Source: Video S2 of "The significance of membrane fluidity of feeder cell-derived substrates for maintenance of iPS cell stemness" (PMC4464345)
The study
Mouse embryonic fibroblasts (MEFs) serve as feeder cells for iPS cells. The authors treat them with mitomycin C (MMC) or fix them with 2.5, 5, 10 or 14% formaldehyde for 10 min, measure the movement of a membrane protein, and compare how well the feeders support iPS cells.

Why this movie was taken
It appears to belong to the single-molecule measurements. MEFs transiently express EGFR tagged with monomeric GFP; bright spots in the greyscale image should be single EGFR-GFP molecules in the basal membrane, seen by TIRF microscopy (60x objective, 488 nm laser, 25 °C). The treatment is not labelled. There are five videos and five conditions, so the second is probably 2.5% formaldehyde, but this is inferred. Single panel, 75 by 75 pixels, 131 frames. Acquisition was at 30.5 ms per frame; playback timing and scale are not given. The coloured strip along the right edge is not explained.

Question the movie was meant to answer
Do individual EGFR-GFP molecules move in the membrane of MEFs after this treatment, and how far?

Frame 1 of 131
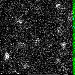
The basal plasma membrane of a fibroblast is being filmed where it lies against the glass, with EGFR-GFP molecules scattered sparsely through it. EGFR crosses the bilayer once, and in other living cells it diffuses laterally, slowed by the cortical actin meshwork, by dimerising with other receptors and by capture in clathrin-coated pits. Formaldehyde reacts mainly with amines, especially on lysines, and joins nearby proteins through methylene bridges, so it could tie a receptor to its neighbours or to the cortex. Lipids are barely cross-linked, so a receptor that escapes bridging could still drift: in other cells over 70% of the transmembrane receptor LYVE-1 stayed mobile after 1% formaldehyde alone (PMC5051640). The experiment probes how completely this cell's treatment, whose strength is not stated, stops that motion.

At this moment a handful of candidate receptors stand above the noise, well separated enough to be followed individually. One is clearly brighter and broader than the rest; it may be a dimer, a small cluster or receptors in an endocytic structure, though one noisy exposure cannot separate these from a single GFP. Several others are faint and diffuse, perhaps because they moved during the exposure or lie slightly deeper in the evanescent field. A single frame cannot reveal mobility; the test is whether each receptor keeps its place in later frames.

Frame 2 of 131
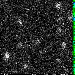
The EGFR-GFP molecules hold their places over this first step: nearly all the candidates seen before, including most of the faint ones, reappear where they were within the width of their own blurred spots. That makes them plausible receptors, but not yet proven ones, because neighbouring frames share part of their noise, as if each blended two exposures. Isolated bright specks that do not return are probably noise. The outlines of the spots change, but with so few photons that need not mean the receptors moved or rearranged.

This fits receptors bridged to neighbours or the cortex by fixation, but it is weak evidence. If the frames are 30.5 ms apart, an EGFR diffusing at about 0.1–0.2 µm²/s, as in other living cells (means of 0.11 and 0.16 µm²/s in PMC6076334), would typically travel only 0.1–0.2 µm, less than the blur of one molecule. Slow or confined receptors would look the same here. The dimness of the faint spots therefore stays unexplained: motion during the exposure, depth or GFP emission noise all remain possible.

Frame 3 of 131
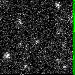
The EGFR-GFP molecules still hold their places, and what varies now is how much light each one gives. The brightest receptor or cluster and most of the others reappear within their own blur. One receptor that was distinct a frame ago has faded to a faint trace at the same spot, with no equally bright neighbour beside it as a short sideways step would leave. That points to a change in emission: single GFPs are known to blink and bleach within milliseconds to seconds, though photon noise alone could do this in one exposure.

Another candidate, barely above noise before, has brightened several spot widths away. It is unlikely to be the faded receptor relocated, since a membrane protein would not diffuse that far in about 30 ms; more probably it is a separate molecule that is emitting more strongly. Whether the dim one recovers in place will help separate blinking or noise from bleaching. Two short steps still cannot distinguish cross-linked receptors from slow ones.

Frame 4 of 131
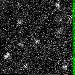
The EGFR-GFP molecules still keep their places three steps in: at least seven, spread across this patch of membrane, glow within a spot width of where they were. Independently diffusing receptors should begin to separate from their starting points by now. If the frames are consecutive, about 90 ms have passed, and the mobility assumed earlier predicts a typical displacement of 0.2–0.3 µm, about the width of one blurred molecule. That none has clearly strayed slightly favours receptors tethered by cross-links, though slow diffusion or confinement by the cortex would look similar over so short a time.

The receptor that faded last time has not recovered; it has sunk further, almost to background, so its GFP has gone dark or bleached and noise in one exposure is a less likely explanation. The fainter receptor just above the lower-right corner drops out too, while the corner receptor emits more strongly without leaving its site. Single GFPs switching on and off independently would give this mixture, and no new spot beside either faded receptor suggests a sideways step. The brightest receptor or cluster redistributes its light only inside its own blur, so nothing suggests it is splitting or moving.

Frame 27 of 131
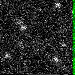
Most EGFR-GFP molecules are still held at fixed sites after 23 more exposures, about 0.7 s at the acquisition rate. The brightest receptor or cluster, the one near the upper right corner and the dimmer one at upper left remain within about a blur width of their earlier positions, and no spot travels between sites in the exposures between. Freely diffusing EGFR, at the rates used before, would typically have gone 0.5–0.7 µm, two or more blur widths. For these receptors, free diffusion is now unlikely; cross-links to the cortex or neighbours fit best, though native confinement or endocytic structures remain possible.

The set of emitting molecules has changed. The right-hand receptor that faded over the first frames is back at its own site, so it had gone dark rather than bleached or left. The brightest one also fell close to background at about 0.4–0.55 s and recovered in place. A receptor near the bottom left went dark abruptly at about 0.35 s and has not returned, the sharp loss expected when one GFP bleaches or enters a long dark state. A new emitter lit at about 0.6 s just below the upper-left receptor, where nothing had shone before; it is probably a GFP leaving a dark state, though capture of a mobile receptor cannot be excluded. The site just above the lower-right corner receptor is at its brightest so far, while the central receptor and the corner one have dimmed for the moment.

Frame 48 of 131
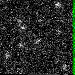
The EGFR-GFP molecules are still switching light output at fixed sites, and the new evidence favours blinking over movement. The receptor in the lower right corner, nearly lost before, shines again in place, and light has returned near the centre, probably from the receptor that had dimmed there. The lower member of the upper-left pair goes dark for at least two exposures, then returns at its site. Bleached GFP would not recover, and a receptor that had diffused away would be unlikely to return so precisely, though capture of another receptor at the same site remains possible.

The two receptors highlighted on the right have faded with at most small shifts, through bleaching, blinking or noise. The receptors at lower left and upper right remain anchored about 1.4 s from the start, when free diffusion at the assumed rates would typically give 0.8–1.1 µm. This strengthens the case for cross-linking, but native confinement could still contribute.

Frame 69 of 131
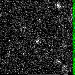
The set of emitting EGFR-GFP molecules thins without general dispersal, which fits bleaching or long dark states of held receptors better than diffusion. The clearest loss is the upper member of the upper-left pair: after shining almost continuously it drops out within an exposure or two at about 1.7 s, and apart from a brief return near 2.0 s it stays dark. A sudden loss in place is what one GFP switching off or bleaching would give. The upper-right and central receptors still shine within a blur width of their former sites about 2.1 s from the start, when free diffusion at the assumed rates would typically give 0.9–1.3 µm.

The best candidate so far for movement is a faint emitter between the upper-left pair and the upper-right receptor, lit since about 1.2 s. At about 1.65–1.75 s its site darkens while a brighter spot shines nearly two spot widths away, and then light returns at the first site. An unbridged receptor shuttling within a small area could do this, but the step is longer than EGFR would typically diffuse in an exposure or two, so two blinking receptors are at least as likely. The left-of-centre receptor and the upper mid-right one have just gone dark, and the lower-left one is faint. Several sites dimmed together near 2.0 s, but the central one did not, so loss of focus is unlikely. Cross-linking remains the best explanation for the majority, though native confinement is still possible.

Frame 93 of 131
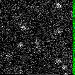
The EGFR-GFP molecules are regaining light output at sites they already occupied, so much of the apparent thinning in the last note was reversible darkening, not bleaching. The left-of-centre and upper mid-right receptors, both near background before, glow again in place. The lower member of the upper-left pair shines clearly, while its upper partner has stayed dark since about 1.7 s and may have bleached. About eight sites are emitting, and most persist through the latest exposures; the lower mid-right receptor has just gone dark.

The lower-left receptor shows the switching best: it flares to near its opening brightness at about 2.2–2.3 s, vanishes into background at about 2.4–2.5 s, and now glows weakly at the same site. The lower upper-left receptor also sinks and returns in place within three exposures, as GFP blinking or photon noise would produce. About 2.8 s from the start, the upper-right receptor and the lower-right pair remain within a blur width of their sites, whereas free diffusion at the assumed rates would typically give 1.1–1.5 µm. Cross-linking probably holds them. Repeated capture of mobile receptors at fixed sites could also restore light, but no receptor is seen travelling between these sites. Wobble smaller than the blur remains undetectable.

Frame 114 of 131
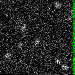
The fibroblast's EGFR-GFP molecules remain fixed in place: seven of the eight sites emitting before still do so within a blur width of their earlier positions. The left-of-centre receptor had gone dark for about 0.25 s and now shines again at its site. The lower-left one is barely detectable for two exposures, then returns, adding to the case for blinking or photon noise. About 3.4 s from the start, free diffusion at the assumed rates would typically give 1.2–1.7 µm, so the shared stillness of these receptors is best explained by cross-linking, with native confinement still possible.

The receptor near the bottom left, unseen since about 0.35 s, lit up again for about five exposures near 3.3 s, within a fraction of a blur width of where it had been. That argues for a GFP in a dark state for nearly 3 s on an anchored receptor, rather than bleaching or escape, though a second receptor at the same site would look alike. The exception is the upper mid-right receptor, dark since about 3.25 s through bleaching or another long dark state. The blurred patch that glowed between it and the upper-right receptor three exposures ago lies at a weak site that has flickered there since the start, so it need not be a mobile receptor passing through.

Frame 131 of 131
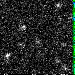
The fibroblast's EGFR-GFP molecules end the recording where they were: the seven sites lit in the last note are emitting within a blur width of their earlier positions, and averaged over many exposures most sit within about a tenth of a blur width of where they began. The lower mid-right receptor, lit in the first frame and flickering since, glows again in place over the final three exposures. The upper mid-right receptor is a separate site and has not returned; bleaching or a long dark state is likely, but its fate cannot be seen. The lower-right corner receptor falls nearly to background, then returns at its site.

The lower-left receptor is again as bright as at the start. Its light is now centred about a quarter of a blur width from where it lay when dim, and back where it was in the opening exposures. Two or more closely spaced GFPs that switch independently, as in a dimer or small cluster, would explain both the brightness and the shift. About 4 s from the start, free diffusion at the assumed rates would typically give 1.3–1.8 µm. The sustained receptors therefore show no resolvable travel, and cross-linking to the cortex or neighbouring proteins is the best explanation. This movie alone cannot rule out native confinement, and sub-blur wobble or a fast, unbridged minority could still escape detection.

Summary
EGFR spans the membrane once and, in other living cells, diffuses laterally. Formaldehyde can stop this by bridging its lysines to neighbouring proteins or the cortex. Over about 4 s (131 exposures of 30.5 ms), most detectable EGFR-GFP molecules in this fibroblast changed brightness but did not resolvably travel. The upper-right receptor shone at one site from 0 to 4 s. The central, left-of-centre and lower-right receptors repeatedly dimmed and returned at theirs. The lower-left receptor was strong until about 0.35 s, nearly dark until 0.6 s, strong to 1 s, intermittent with a flare at 2.2–2.3 s, then strong again after 3.5 s.

Other sites changed more lastingly. The lower member of the upper-left pair first lit at about 0.6 s, and the upper one went largely dark at about 1.7 s. Of the two mid-right receptors, the upper went dark at about 3.25 s and stayed dark, while the lower flickered on and off and is lit at the end.

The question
The movie largely answers it: most receptors that can be followed do not move beyond a blur width, roughly 0.3 µm if diffraction-limited; no scale is given. Their mean positions agree from start to end to about a tenth of that width, when free diffusion at 0.1–0.2 µm²/s would typically give 1.3–1.8 µm. Displacements stop growing after the first few exposures.

The paper's other videos show that this stillness is not a limit of the method. Spots in Video S4 roam freely, with squared displacement growing more than 50 times faster than here; those in S5 are intermediate, and those in S1 and S3 are nearly as still as these. None is labelled, but S4 is probably the unfixed, mitomycin-treated cell, which would make this movie more likely a stronger fixation than the mildest one. Cross-linking is therefore the likely cause of the arrest. Smaller wobble, fast receptors and the fate of sites that went dark remain unresolved.

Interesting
The lower-left receptor falls near background repeatedly, yet ends about as bright as it began, and its light is centred about a quarter of a blur width away when bright than when dim. Two or more blinking GFPs on an anchored dimer or small cluster would explain this (fairly sure). Photon-count step analysis and varied laser power could test it, since light-driven blinking should change with power.

A spot near the bottom left went dark at about 0.35 s and reappeared in place for about five exposures near 3.3 s. A dark state of nearly 3 s on an anchored receptor is more likely than bleaching or escape (moderately sure). Dark sites should therefore not be counted as lost receptors.

A faint emitter between the upper-left pair and the upper-right receptor darkened at about 1.65–1.75 s while a spot shone nearly two blur widths away, then relit. Two blinking receptors are at least as likely as one unbridged receptor shuttling locally (low confidence). Faster imaging with a photostable dye, across formaldehyde doses and in untreated cells, would measure any mobile fraction.

